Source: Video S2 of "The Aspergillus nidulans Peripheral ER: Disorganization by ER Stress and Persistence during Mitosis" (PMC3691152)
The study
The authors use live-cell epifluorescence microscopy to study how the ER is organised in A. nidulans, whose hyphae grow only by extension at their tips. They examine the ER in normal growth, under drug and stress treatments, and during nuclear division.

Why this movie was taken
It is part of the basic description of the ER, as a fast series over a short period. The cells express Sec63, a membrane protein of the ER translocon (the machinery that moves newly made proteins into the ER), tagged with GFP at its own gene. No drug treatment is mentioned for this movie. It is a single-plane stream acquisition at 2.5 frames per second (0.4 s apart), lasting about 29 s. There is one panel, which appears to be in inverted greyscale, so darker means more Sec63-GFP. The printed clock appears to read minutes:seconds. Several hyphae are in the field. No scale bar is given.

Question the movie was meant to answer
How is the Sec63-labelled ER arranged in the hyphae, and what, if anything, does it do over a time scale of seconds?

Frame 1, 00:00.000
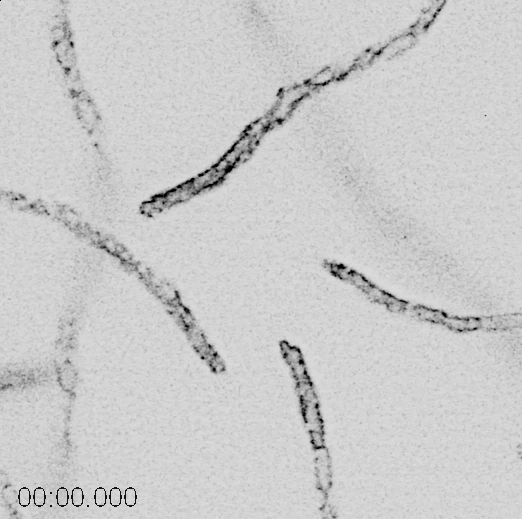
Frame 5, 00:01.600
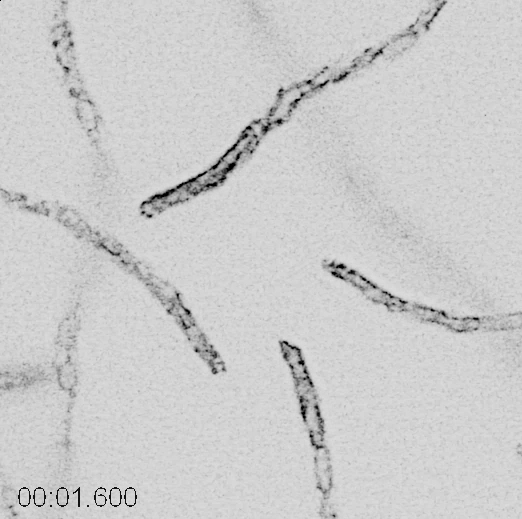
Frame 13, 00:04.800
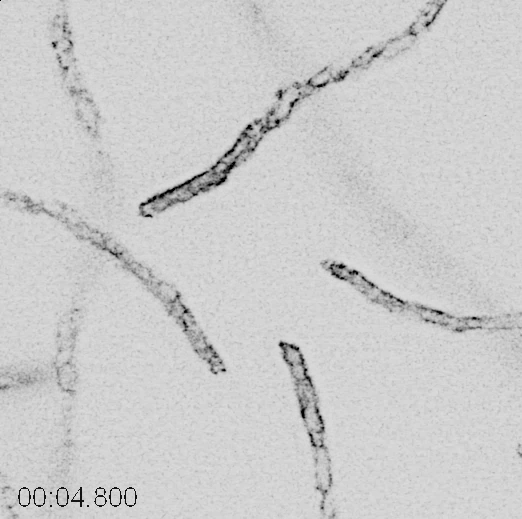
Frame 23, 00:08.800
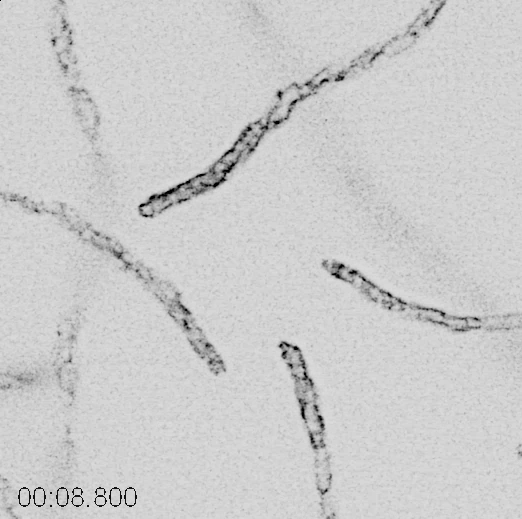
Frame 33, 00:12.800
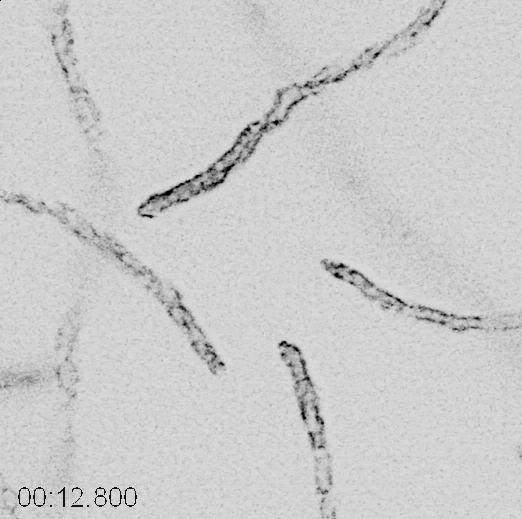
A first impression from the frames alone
Sec63-dense apical stretch ends at a sharp boundary rather than fading gradually. Seen: in the lowest hypha, dense mesh gives way within about one hypha width to a pale-centred loop with thin walls. A similar step occurs in the weakly labelled hypha. In the strongest hypha, density drops near a narrow neck where the flank strands converge. The steps stay in nearly the same place for 29 s while the mesh around them rewires. Established: a membrane protein in a continuous ER should tend to even out by diffusion, so a sharp persistent step needs more membrane, a partition or retention. Inference: a nucleus or large vacuole may displace the mesh, or the tip may hold a distinct translocon-rich ER domain. Tilt out of the focal plane could sharpen a gradient, but is less likely to do so in several hyphae at different orientations.

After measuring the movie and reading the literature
Dense tip ER often ends at a nucleus
In two of the three fungal filaments named, the dense, translocon-rich ER behind the tip ends abruptly at a pale loop that is probably a nucleus, whose envelope carries little of the labelled protein, as the source paper's own figures show.

What cannot be tested comes first: this movie has no nuclear or vacuolar marker, no z-stack and no bleaching experiment. What the pale loops are, and whether Sec63 crosses the step freely, can only be inferred.

Hyphae grow at their tips, and in A. nidulans the ER carrying the translocon is concentrated there. The first reader saw the dense stretch end abruptly in three hyphae. That holds in two of three. In the lowest, signal falls 2.9-fold within about 3 pixels, in a hypha about 16 pixels wide, and the edge stays within about 6 pixels for 29 s. In the weakly labelled one it falls 2.2-fold as sharply and partly recovers behind. In the strongest the fall is long and uneven, and the neck (1.5-fold) is nothing special. Bleaching of about 20% cannot place a fixed step. Defocus is unlikely: the dim loops' walls are as sharp as the dense stretch.

The best explanation is a nucleus. In Video S3, one tip hypha with a chromatin marker, signal is clearly lower at the nucleus than just ahead in 19, 21 and 13 of 21 frames for three nuclei, and overall about 0.7 of that between nuclei. In S1, 6 of 6 in-focus tips have a pale loop near the rear of the dense stretch, but only about one has a clean step, judged by eye. A sharp end is therefore not the rule.

Several results limit this reading. My tracking of the dense edge with the leading nucleus depends on threshold (within 10 pixels in 15 of 22 frames at one setting, 3 at another), and the link is weak once shared forward growth is removed. Recovery behind nuclei is incomplete. After mitosis a nucleus sits inside the dense zone and the rear edge keeps no fixed relation to a nucleus. In the lowest hypha, signal stays low in the little that is visible behind the loop. A tip-weighted ER distribution must exist independently; a nucleus at its rear can sharpen the edge.

The source paper already shows this. Fig. 1 labels the pale loop behind dense ER as nucleus, Fig. 3B marks it with HhoA, Fig. 4A shows it through focus, and the text reports faint envelopes and strands ahead of the leading nucleus. Figs 6A and 7, untreated, show no clean step. The paper does not measure the step. What remains new is a pair of measurements; barrier, retention or plugging remain untested.

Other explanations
(1) Distinct translocon-rich domain with diffusion barrier or retention setting the sharp edge: about 7%. For: dimmer walls behind the step; signal stays low behind the loop in the lowest hypha; the S3 dense zone persists after nuclei enter it. Against: partial recovery in the weak hypha and behind some nuclei; no FRAP. Polarised peripheral ER without a barrier is published and is part of my explanation. (2) Large vacuole: about 10%. For: no marker here. Against: Sec63 outlines the loop and the shape matches marked nuclei. (3) Tilt out of focus: about 3% for the lowest hypha, more for the strongest hypha's long fall. Against: equally sharp loop walls; the pattern persists in z-planes of Figs 1 and 4A. It probably contributes in S3, where a pale zone at about 310-380 px stays fixed after frame 20 and nearby nuclei blur. (4) Septum: under 3%; loop closed at both ends; no marker. (5) Bleaching or display: rejected for position and sharpness; contrast processing could exaggerate ratios.

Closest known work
Nearest opened: PMC3691152 (source), same label and pattern: faint envelopes, polarised strands, dense ER ahead of the leading nucleus. Left as new: only the numbers for sharpness and persistence in two hyphae. PMC12925633 (passages read): A. nidulans, Sec63 predominantly labels cortical ER; no boundary described in those passages. PMC5347122 (passages read): Fusarium, thin perinuclear and reticulate peripheral ER; no apical boundary there. Not opened, seen in search listings only: PMC4009826 (yeast ER diffusion barrier at the bud neck; different site and organism) and PMC7264229 (fission yeast nuclear envelope-ER boundary, Lem2 and Lnp1). The A. oryzae and U. maydis ER papers cited by the source were not found.

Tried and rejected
Automatic step finding in S1 failed (ratios above 30 from background or another hypha), so S1 is by eye only. In S3 the free step finder often chose the second nucleus. My first edge-tracking result (rho 0.91, 20 usable of 22 frames) was retested with four thresholds and detrending and proved weak, so it no longer carries the argument. Defocus was tested by wall width and rejected for the dim loops. Post-mitotic edge against nuclei: no consistent relation, and blurred nuclei of another hypha overlap there. Literature searches gave no closer paper.

